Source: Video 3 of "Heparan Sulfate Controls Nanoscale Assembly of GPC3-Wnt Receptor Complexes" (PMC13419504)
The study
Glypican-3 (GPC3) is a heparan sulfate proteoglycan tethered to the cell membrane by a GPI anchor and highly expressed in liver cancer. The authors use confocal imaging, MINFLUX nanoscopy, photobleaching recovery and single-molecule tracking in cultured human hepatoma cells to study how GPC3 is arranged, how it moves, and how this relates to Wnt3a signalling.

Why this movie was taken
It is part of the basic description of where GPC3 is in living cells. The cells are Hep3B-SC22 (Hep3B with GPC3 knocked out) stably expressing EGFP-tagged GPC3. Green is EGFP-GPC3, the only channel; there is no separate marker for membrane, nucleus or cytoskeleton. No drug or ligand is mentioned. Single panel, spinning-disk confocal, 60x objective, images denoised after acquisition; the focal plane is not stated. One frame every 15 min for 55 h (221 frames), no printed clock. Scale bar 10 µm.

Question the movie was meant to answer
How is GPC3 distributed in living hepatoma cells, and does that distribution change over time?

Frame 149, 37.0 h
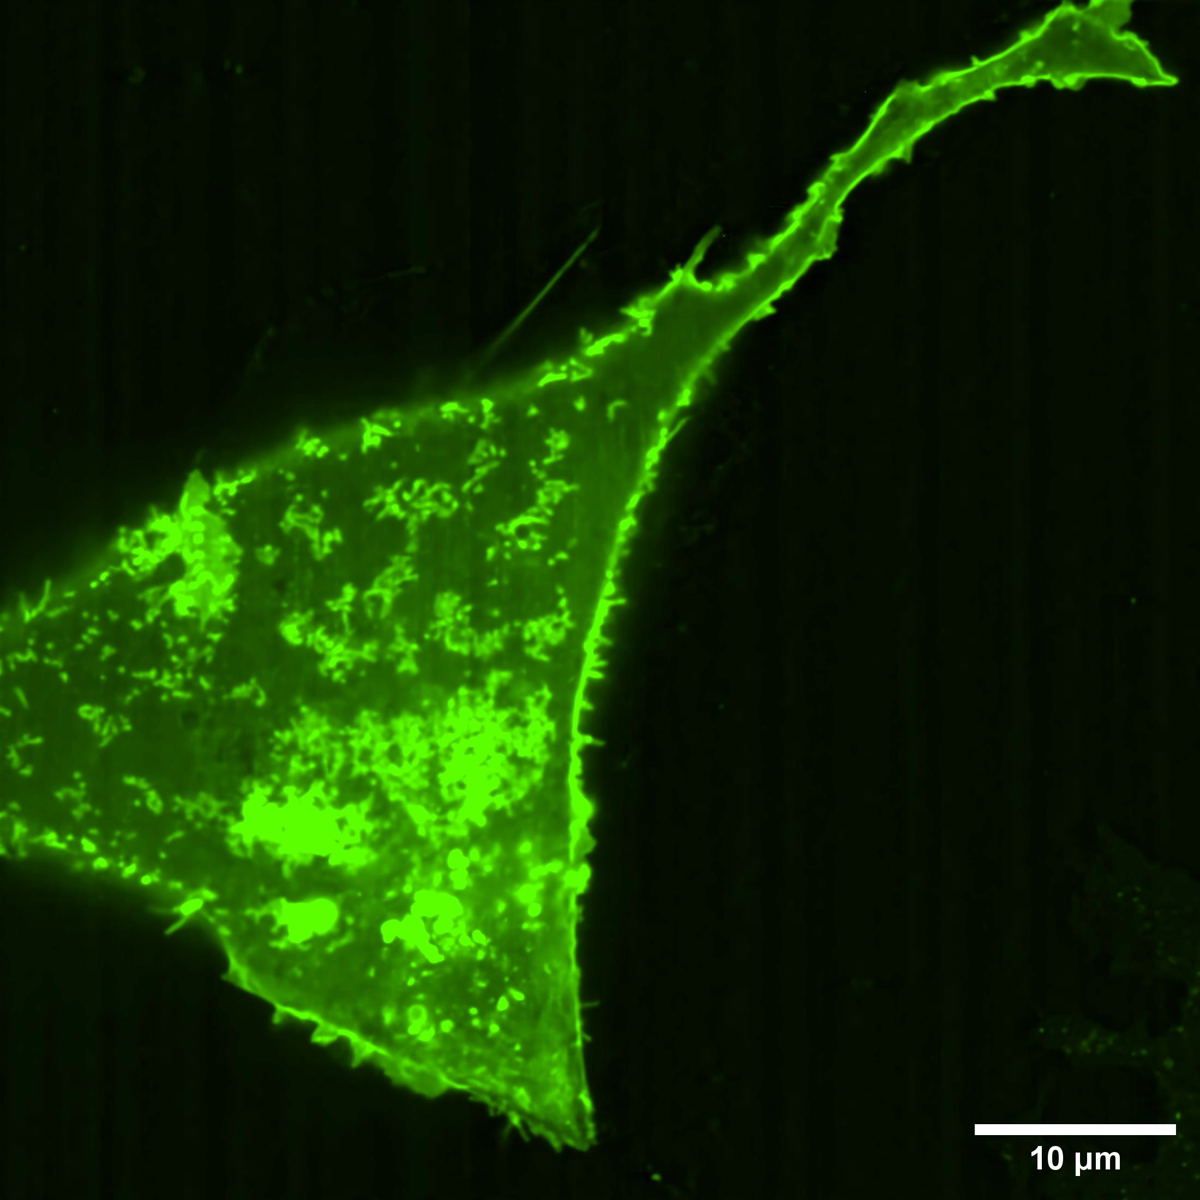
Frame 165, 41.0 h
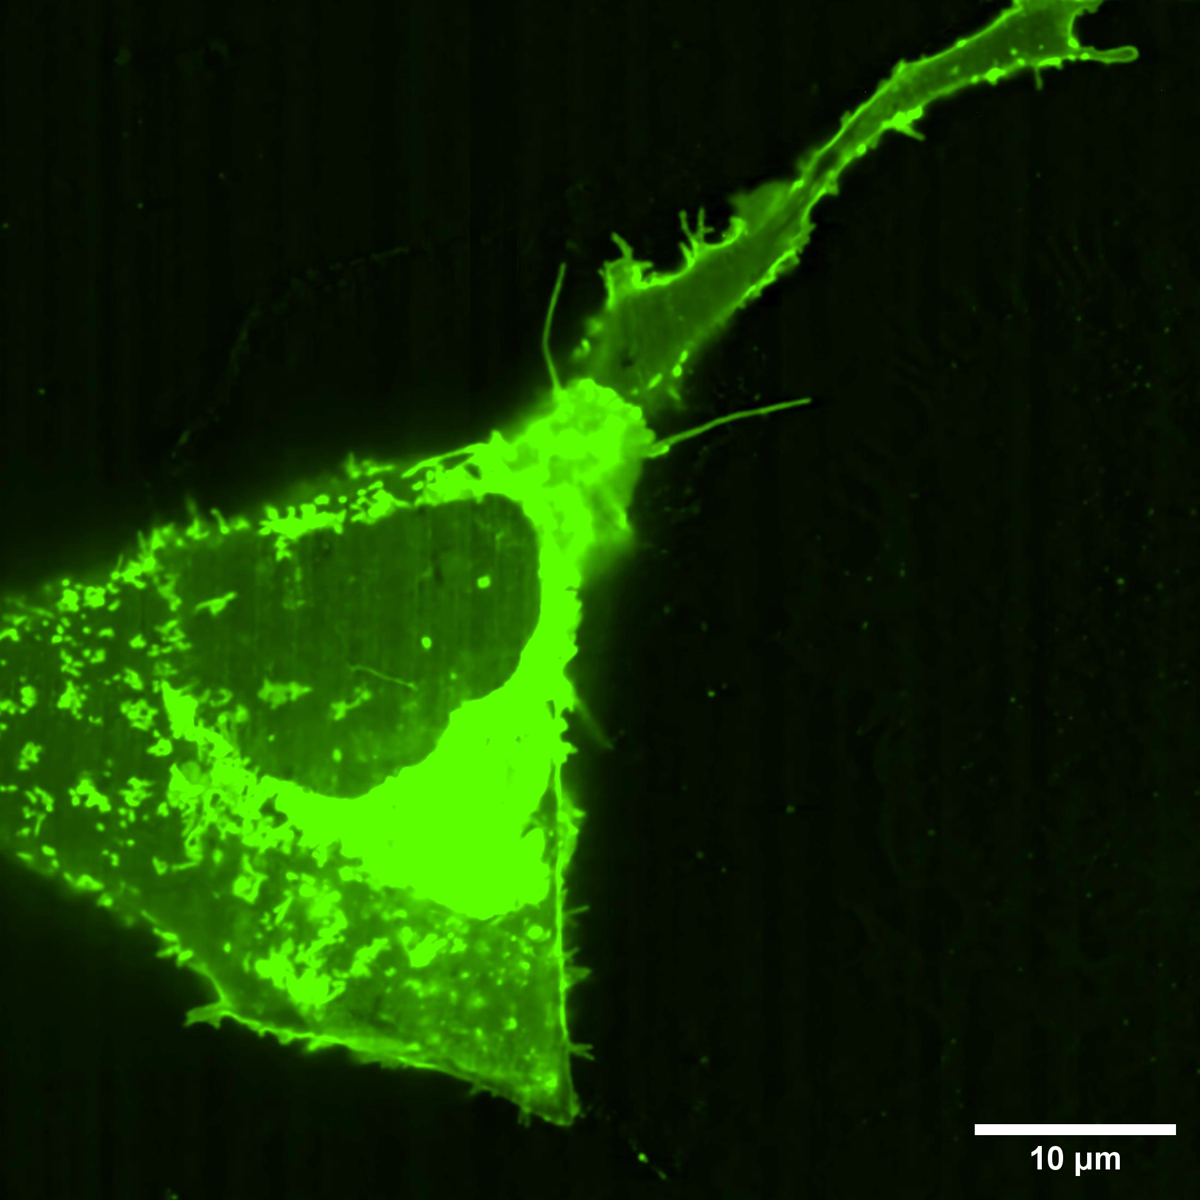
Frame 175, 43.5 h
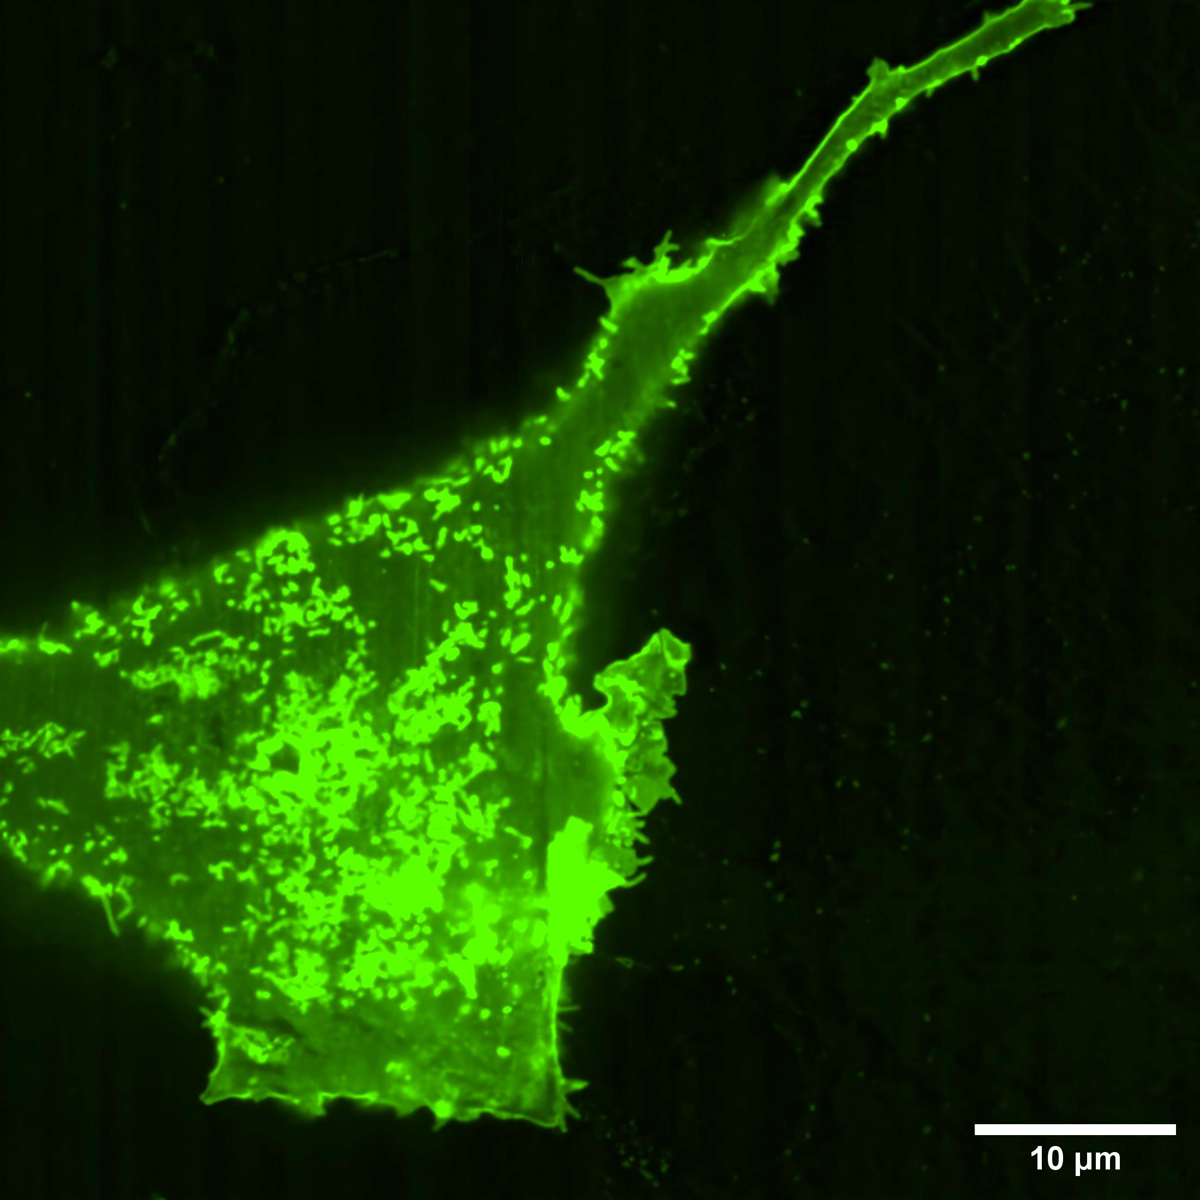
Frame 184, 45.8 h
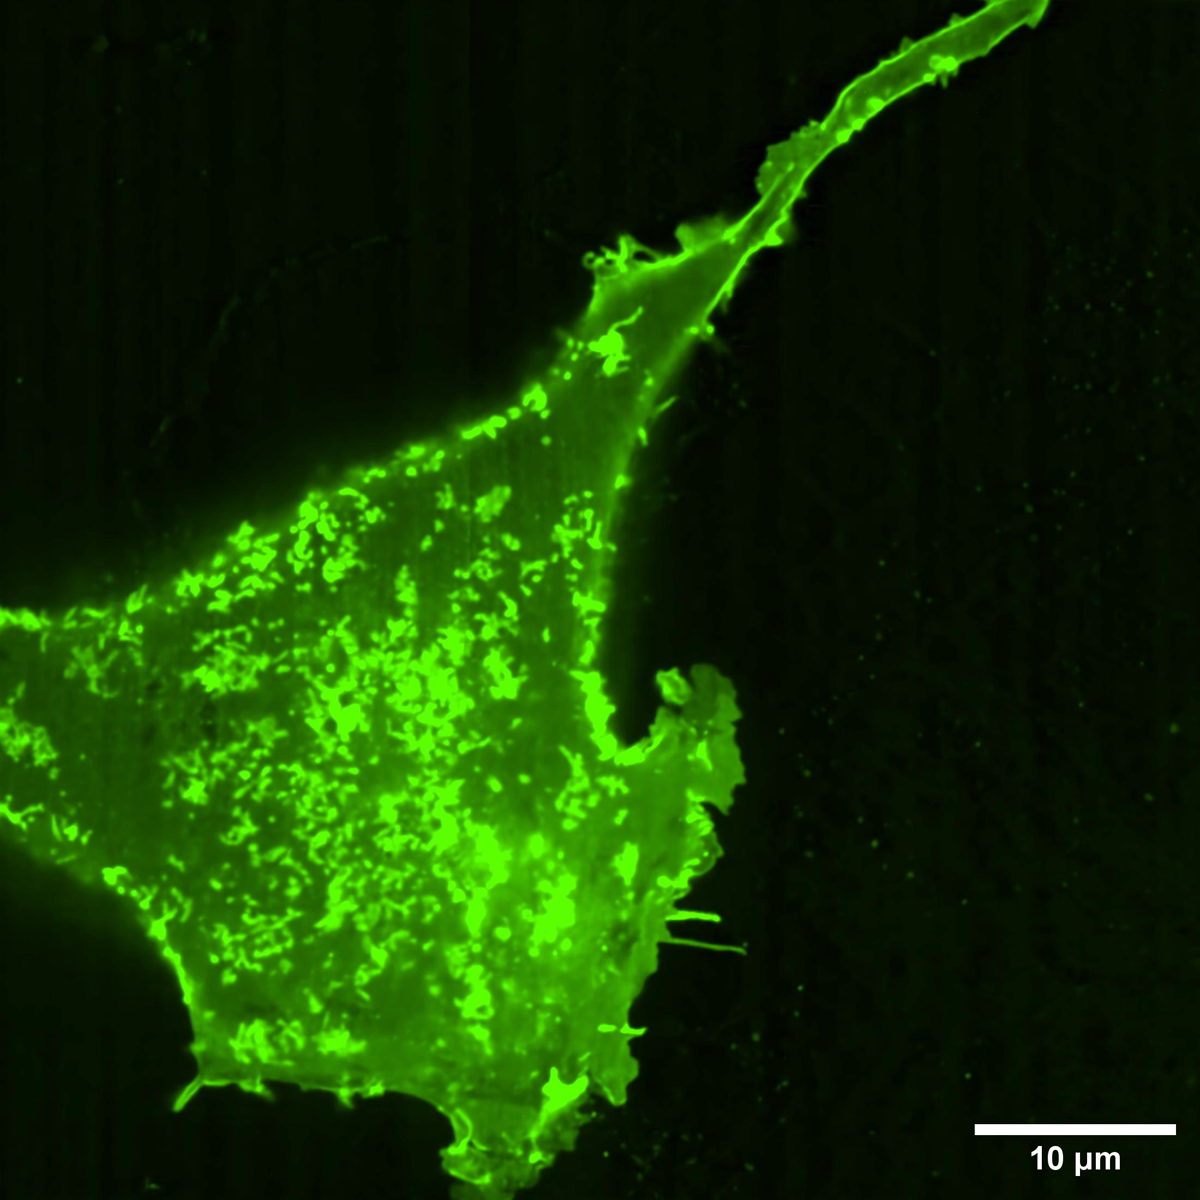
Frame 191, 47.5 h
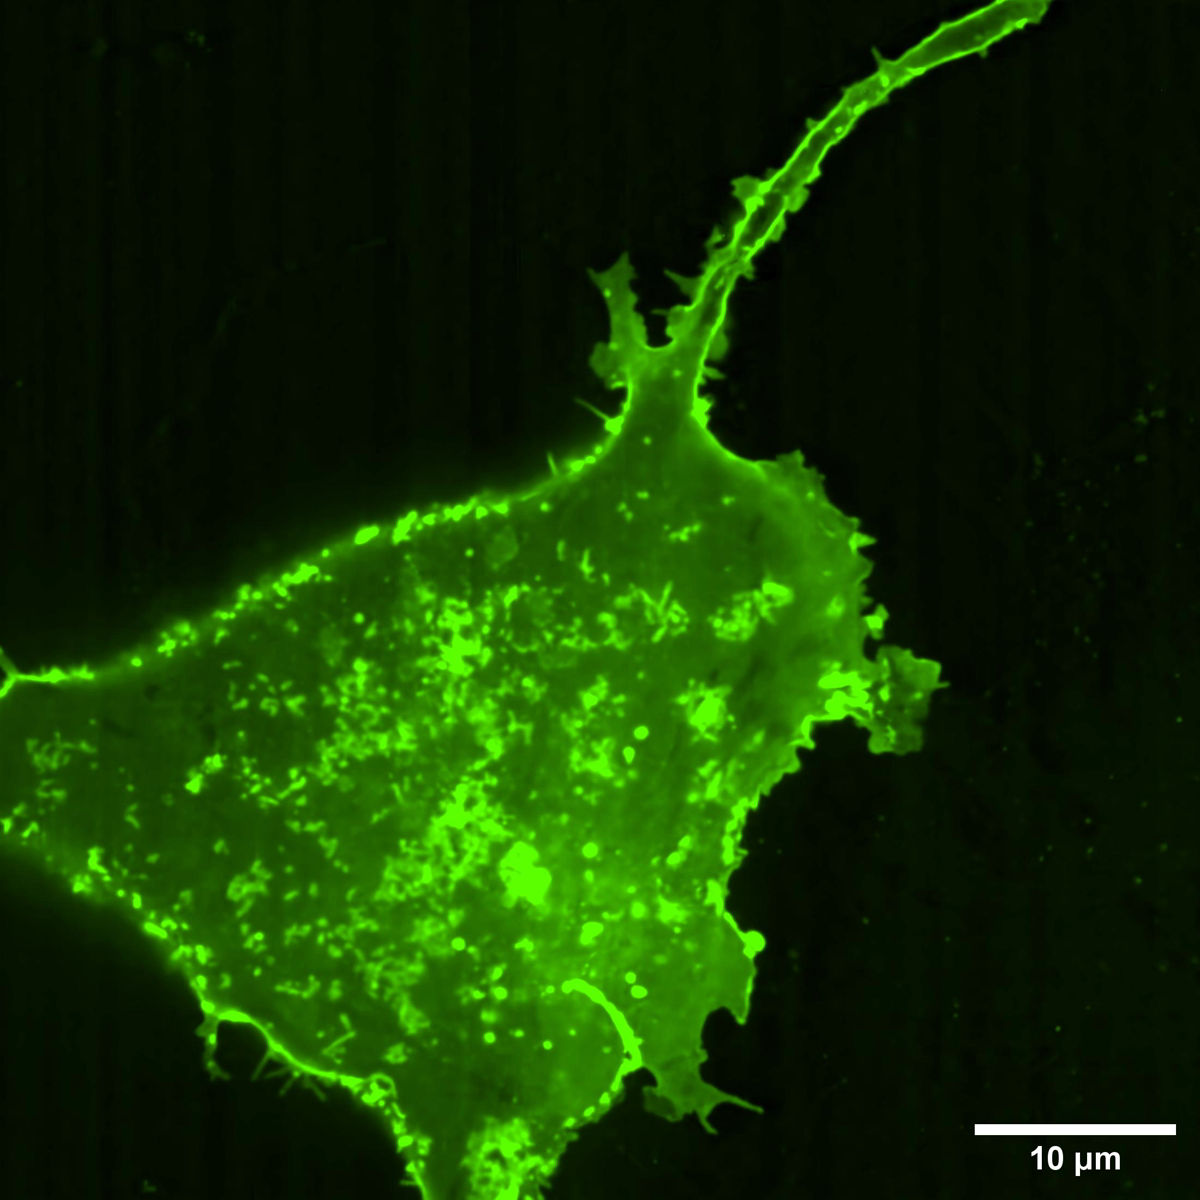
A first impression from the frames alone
A transient crescent clears all but a few rods from an 18 by 14 µm area while flat GPC3 remains. Seen: rods cover this area at 40.8 h; at 41.0 h it is almost bare with a sharp border, dim uniform GPC3 and only a few dots and fine threads, beside a saturated band and swollen neck. The notes find rods back by 41.2 h. Known: Hep3B cells make circular dorsal ruffles. Inference: this is a natural perturbation separating diffuse GPC3 from GPC3 held in relief structures. Almost complete removal and return within 15 min each suggests rods are swept or dismantled as a class and rebuilt very quickly. A cytoplasmic or nuclear displacement or focus change is possible.

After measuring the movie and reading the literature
Bright GPC3 rods briefly vanish from one patch
In one liver cancer cell, a patch of about 190 square micrometres lost nearly all its bright GPC3 rods for a single frame, beside a very bright curved band, and rods were partly back 15 minutes later; a large surface ruffle is the likeliest cause but was not tested.

What was not tested comes first. The movie has one colour, one plane and a frame every 15 min, so neither the height of the rods nor a moving wave can be checked. The other movies are too short. The cause is therefore inferred, from one cell.

The observation is real. In frame 165 (41.0 h) a 189 µm² area of the upper cell body is nearly free of the bright GPC3 rods. The bright fraction falls from 0.45 to 0.045, then is 0.27 and 0.47 in the next two frames. Elsewhere in frames 115-186 the same area stays at or above 0.14. The flat signal goes 109, 95, 100, within its usual range. Cell edge and substrate are as sharp as in neighbouring frames. The first reader's 'return within 15 min' is partly right: full return took up to 30 min.

Beside the patch lies a saturated crescent. The saturated area of the cell rises by about 65 µm², against about 77 µm² of rod area lost, but clipping prevents a balance.

Two more events were found by eye. At 11.75 h a 60 µm² patch drops from 0.34 to 0.03 among saturated rings and arcs. At 37.25 h an already sparse area drops from 0.20 to 0.04 beside a bright sheet. That makes 3 events, 2 strong, 1 weak, all outlined from their barest frame.

Several measurements do not help. A blind scan for empty circles did not pick out frame 165. Rod positions were already reshuffling before the event. A test using dark slits was inconclusive. Bright masses also occur at other times with no bare patch noticed.

The best explanation is a large circular dorsal ruffle, about 0.7. Hep3B cells make these, occasionally unstimulated (PMC9264614). In fibroblasts their interiors lose cortical actin, and their fronts could cross this area in a few minutes. A bottom-side wave or a bulging nucleus remains possible. Whether rods are swept away or dismantled is unknown.

The source paper reports bundles that associate and dissociate, places them on the bottom membrane with E-cadherin, and says they concentrate into rafts during migration. It mentions no bare patches in the passages read, and Fig. 5D skips all three times. If the ruffle reading is right, some rafts in this cell are folded membrane. What may be new is only the pairing: rods lost while flat GPC3 remains. Fast 3D imaging with actin and a neutral membrane label, unsaturated, would decide.

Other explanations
1. Bottom-side actin wave or adhesion change with rods on the bottom membrane, as the paper says: fits the bare area and bright front; not excluded; about 0.15. The blurred, overhanging neck swelling weakly favours a raised fold. 2. Nucleus, vacuole or bulge lifting rods out of focus: the size fits a nucleus and no nuclear marker exists; against it, the flat signal is in its usual range, some rods and a thread stay sharp, and patches appear in different places; about 0.07. 3. Ordinary rod turnover or concentration during migration: the area is otherwise at or above 0.14 in frames 115-186 and the border is sharp; this fits event 150 better than the other two; about 0.04. 4. Focus change: edge and substrate sharpness unchanged; about 0.02. 5. Denoising, clipping or display: cannot by itself make a local bare patch, though it hides band structure and may remove faint rods; about 0.02.

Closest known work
Nearest: PMC9264614 (opened, passages; figures not viewed): circular dorsal ruffles in Hep3B, with EGF or insulin and occasionally in plain culture; rounded but broken outline by SEM. Same cell line and shape; differs in fixed cells, no GPC3, no clearing of protrusions in the passages read. PMC5481797 (opened, passages): actin-depleted interior with a dense front, in fibroblasts. PMC4289068 (opened, passages): wave speed, arcs, recurrence. PMC4581547 (opened, passages): GFP-HAS3 labels and induces dorsal ruffles bearing thin protrusions. PMC11507850 (opened, passages): review. PMC7988330 (opened, no keyword match). PMC7616836 (abstract only). Left as possibly new: GPC3-bright rods lost from the bare side of a ruffle-like band while flat GPC3 remains, 3 events in one cell. Ten or fewer title/abstract searches cannot show that nobody has published it.

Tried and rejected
Largest-empty-circle scan: dominated by flat margins, sparse early frames and the rounded-up phase, so it did not pick out 165. First outline leaked across the cell (351 µm²) and was restricted. Dark slits as a bottom-plane test: inconclusive. Early unsaturated frames 4-9, where a true intensity balance would be possible: moving rod clusters, no comparable bare patch. 'Rods return to new places' as evidence for the ruffle: dropped, since positions were already reshuffling before the event. Equal bound fraction in dense and sparse areas as support for membrane relief: dropped, because the paper's two probes disagree (Fig. 5G with Fab looks equal; Fig. S3 with YP7-ATTO647N gives 71.4 against 66.2%).

